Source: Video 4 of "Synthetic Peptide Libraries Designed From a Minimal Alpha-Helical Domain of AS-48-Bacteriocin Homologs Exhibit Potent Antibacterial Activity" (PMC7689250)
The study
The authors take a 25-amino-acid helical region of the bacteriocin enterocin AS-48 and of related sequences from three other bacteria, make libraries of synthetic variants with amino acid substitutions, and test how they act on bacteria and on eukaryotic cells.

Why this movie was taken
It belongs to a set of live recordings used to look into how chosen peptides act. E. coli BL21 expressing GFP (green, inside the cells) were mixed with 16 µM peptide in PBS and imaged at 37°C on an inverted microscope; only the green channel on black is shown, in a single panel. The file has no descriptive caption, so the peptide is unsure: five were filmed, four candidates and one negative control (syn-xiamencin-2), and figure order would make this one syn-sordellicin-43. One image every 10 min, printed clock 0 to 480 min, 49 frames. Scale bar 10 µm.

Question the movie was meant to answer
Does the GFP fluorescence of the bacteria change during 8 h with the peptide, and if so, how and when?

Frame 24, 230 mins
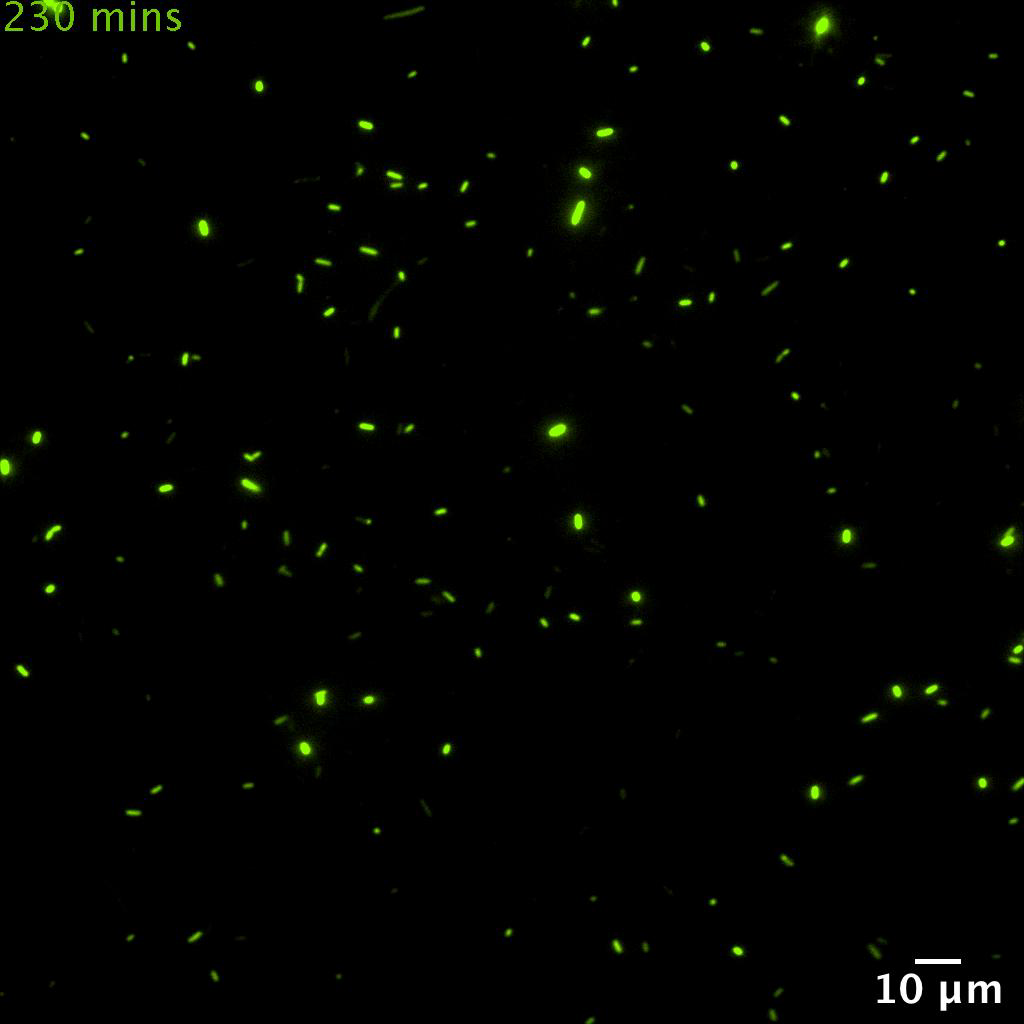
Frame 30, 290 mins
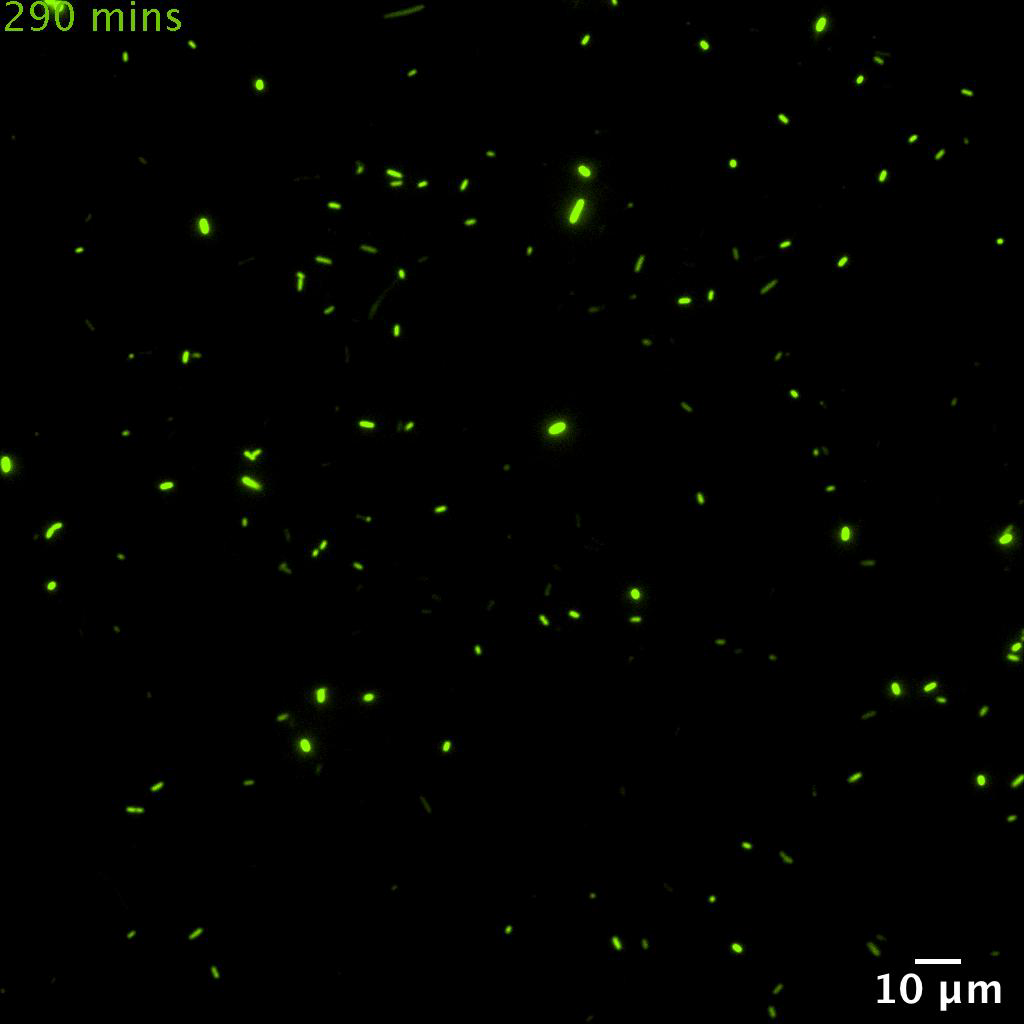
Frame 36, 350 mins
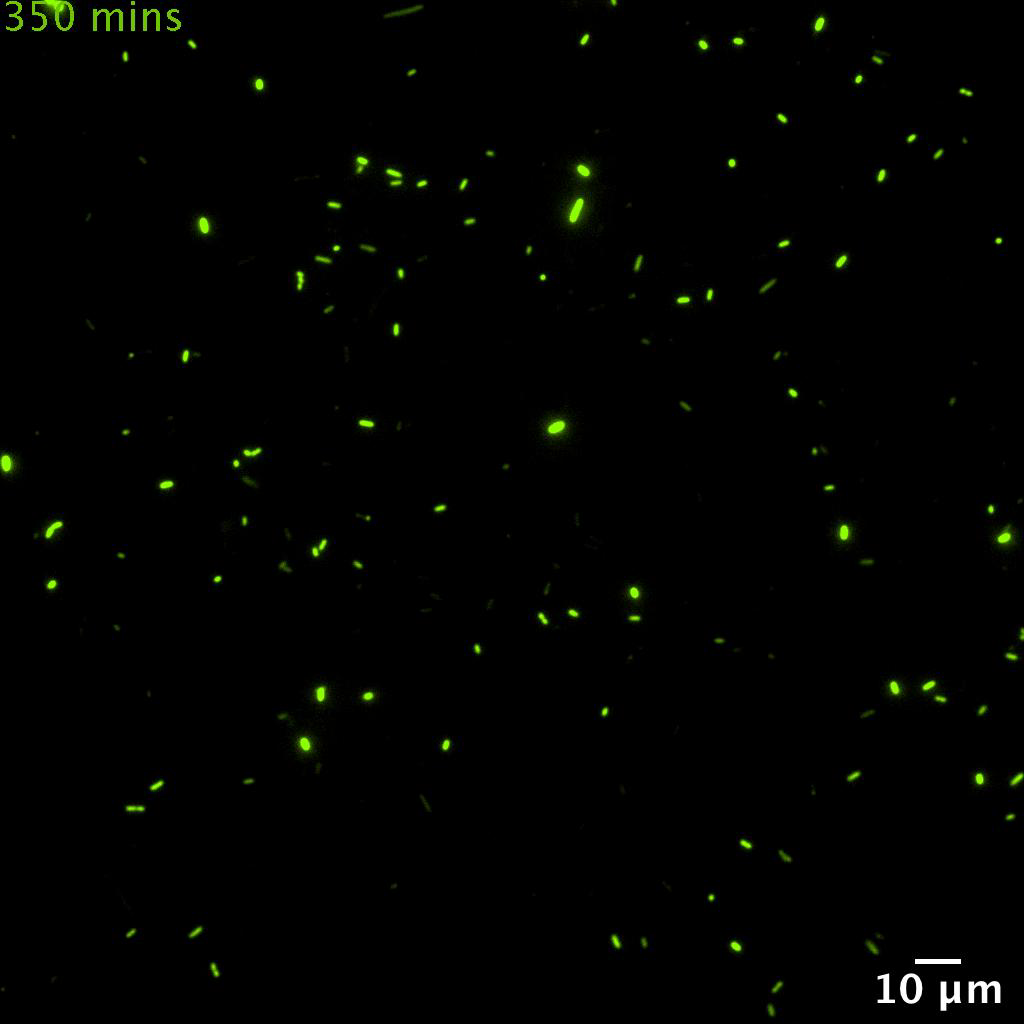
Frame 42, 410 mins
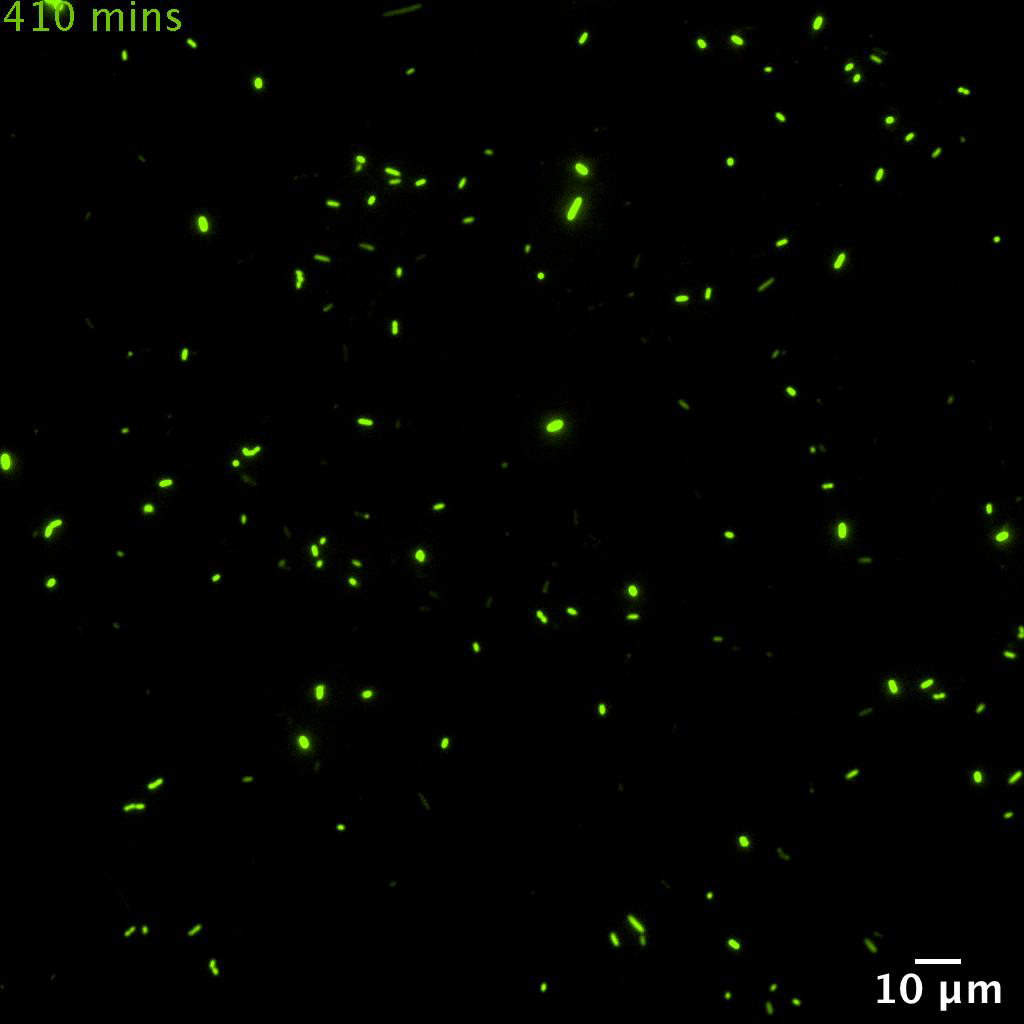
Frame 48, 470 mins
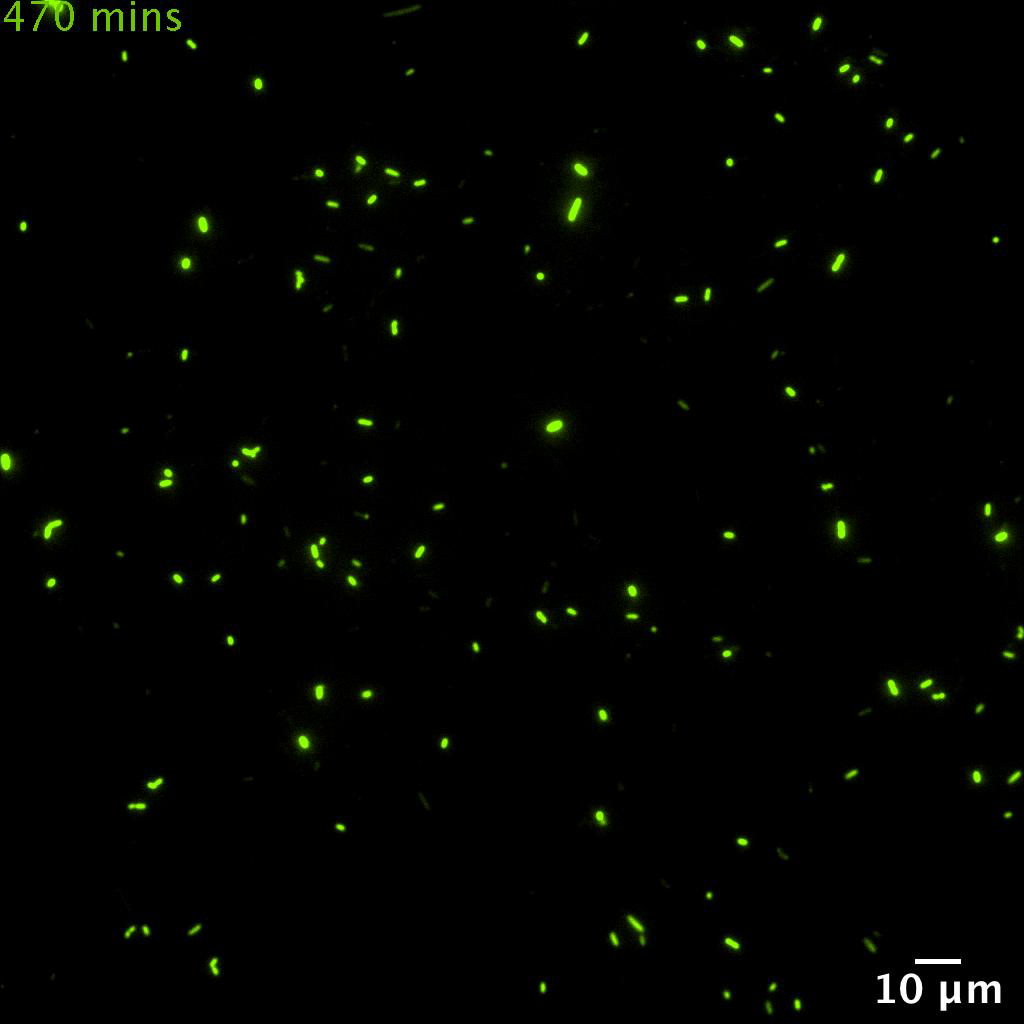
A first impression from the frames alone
A minority of survivors grows, makes GFP and constricts in PBS with peptide after a lag of about 200 min. Seen: some rods that stay in place lengthen, brighten and become two-lobed between about 200 and 480 min. The isolated upper-right rod becomes clearly longer and pinched, and the large right-centre rod becomes dumbbell-shaped. One lower-right rod resolves into two bodies at 480 min. The notes put total GFP gain above 50% in about 20 of 95 followed cells, with almost none in the sister recordings. Known: PBS supplies no carbon or nitrogen source, and starved E. coli can recycle dead cells. Inference: growth starts as losses become sparse, so released cytoplasm may feed survivors while dead envelopes soak up free peptide. A membrane-active treatment would then create both the food and the refuge for its own survivors. Carried-over medium is a duller alternative.

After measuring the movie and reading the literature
Some peptide survivors start growing again
In one recording, after an antibacterial peptide has removed most of the glowing E. coli from view, 20 of 96 followed survivors slowly lengthen and brighten over the next five hours; why they can do so was not tested.

What causes this regrowth is untested. There is no washed-cell, lysate add-back, free-peptide or plating experiment, and the control movie is not available. What can be judged is whether the growth is real.

It is, in a minority. Of 96 objects followed from 200 to 480 min, 20 gain GFP more than 1.5-fold without jumps while lengthening steadily, from a median of about 2.3 to 3.4 µm (scale). Run backwards in time, the same test finds 2. Length at half of peak rises in all 20, and in 14 the length gain is over twice the width gain. Other cells in the same frames stay constant or fade. Two of the 20 were already multi-cell objects. Blooming adds to most length gains: width is steady in only 4. Median GFP of the gainers is flat to about 210 min, then reaches 2.3-fold.

Constriction is narrower than the first reader wrote. A few rods pinch or become two-lobed by eye, but an admittedly insensitive measure finds a new waist in 2 of 20. The large right-centre rod lengthens at constant width, yet its clipped GFP gains only 1.24-fold and fails the strict test. The lower-right pair could be a cell that settled.

The strict test finds 0 of 305 and 0 of 121 in Videos 2 and 3. Video 1 (0 of 8, mostly saturated) is too weak to count. Those movies have other peptides: by Figure 5 this one is syn-larvacin-39, whose MIC is below 0.0156 µM at a fixed low inoculum in broth. Growth at 16 µM therefore suggests, without proving, that free peptide has fallen. Sequestration by dead cells does this with LL37 in E. coli and is one proposal for cecropin in Enterobacter.

Feeding by lysate is possible but not required. The Methods add peptide in PBS to diluted cells and state no wash for imaging. The inactive-peptide control in Figure 5A also gains cells and fluorescence, although settling may explain that and its 4 h and 8 h panels look alike. Growers have no more cells lost nearby, a weak test. Growth from internal reserves is also not excluded.

The paper reports only a fall in fluorescence for this peptide, and its supplement has nothing on imaging. The finding is a caution that a net fall can hide recovery: one recording, a new case of known survivor regrowth.

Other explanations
1. Lysate as the main food (first reader), about 20%. For: growth follows losses; lysate feeds E. coli in carbon-free M9 (PMC8902688). Against: large GFP losses without regrowth in Videos 1 and 3; growers have no more cells lost nearby (60 px: 2.23 against 2.36, p=0.81; 100 px: 4.8 against 5.6, p=0.14). Both are weak, because nutrients diffuse and peptide may persist.

2. Enlargement and GFP maturation from reserves, with no net nutrient, about 13%. For: few measured constrictions (2 of 20) and width also rises. Against: half-peak length up in 20 of 20, GFP up to 5x, and newcomers enlarge too. Not excluded.

3. Focus, tilt, lamp or blooming as the whole cause, about 4%. Against: non-growers and faders in the same frames, 20 forward against 2 reversed, length gain at least twice width gain in 14 of 20. Blooming is a real contributor.

4. Settling or merging cells: real for several of the 30 raw gainers (e.g. y171,x359; y549,x321) and open for the lower-right pair; jump-free tracks mostly exclude it.

5. Resistant mutants or contaminant, about 3%; untested.

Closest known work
NEAREST: PMC6298785 (opened by passages), E. coli with LL37: a non-growing group absorbs peptide, a growing group survives by that sequestration, with a growth lag. Same: species, two groups, lag. Differs: rich medium, doses near MIC, uptake measured. PMC11379400 (opened by passages), Enterobacter cloacae with cecropin B: die-off then inoculum-dependent regrowth, single cells, proteolysis or sequestration proposed; 0% divided at 20x MIC on pads. Differs: species, peptide, LB.

PMC8902688 (opened by passages): sonicated lysate supports E. coli in M9 without carbon, about 7-fold more CFU. No peptide, no movie. PMC13196028 (opened by passages): phage lysis raises survivors' growth rate, glucose present.

Abstract only: PMC5296608, PMC12467774 and PMC7831100. The cited Fields 2020 methods paper was not found.

LEFT AS NEW: only an instance, syn-larvacin-39 survivors regrowing at >=1000x nominal MIC in a PBS-based mix, cause untested.

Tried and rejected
- Drift of lamp, focus or gain as full cause: rejected by simultaneous growers and faders and by time reversal, 20 against 2 of 96.
- Blooming as full cause: rejected by length/width gains, but it contributes in most cells.
- Automatic waist detection: only 2 of 20, insensitive in clipped cells; the claim of constriction was narrowed.
- Red channel as unsaturated readout: not usable.
- GFP minima at 40-100 min as growth onset: rejected, refocusing.
- Local feeding: no association.
- Six raw GFP gainers in Video 2: all have abrupt jumps (0.57-1.83 in log GFP), not growth.
- Video 1 as a negative: dropped, too few and saturated cells.

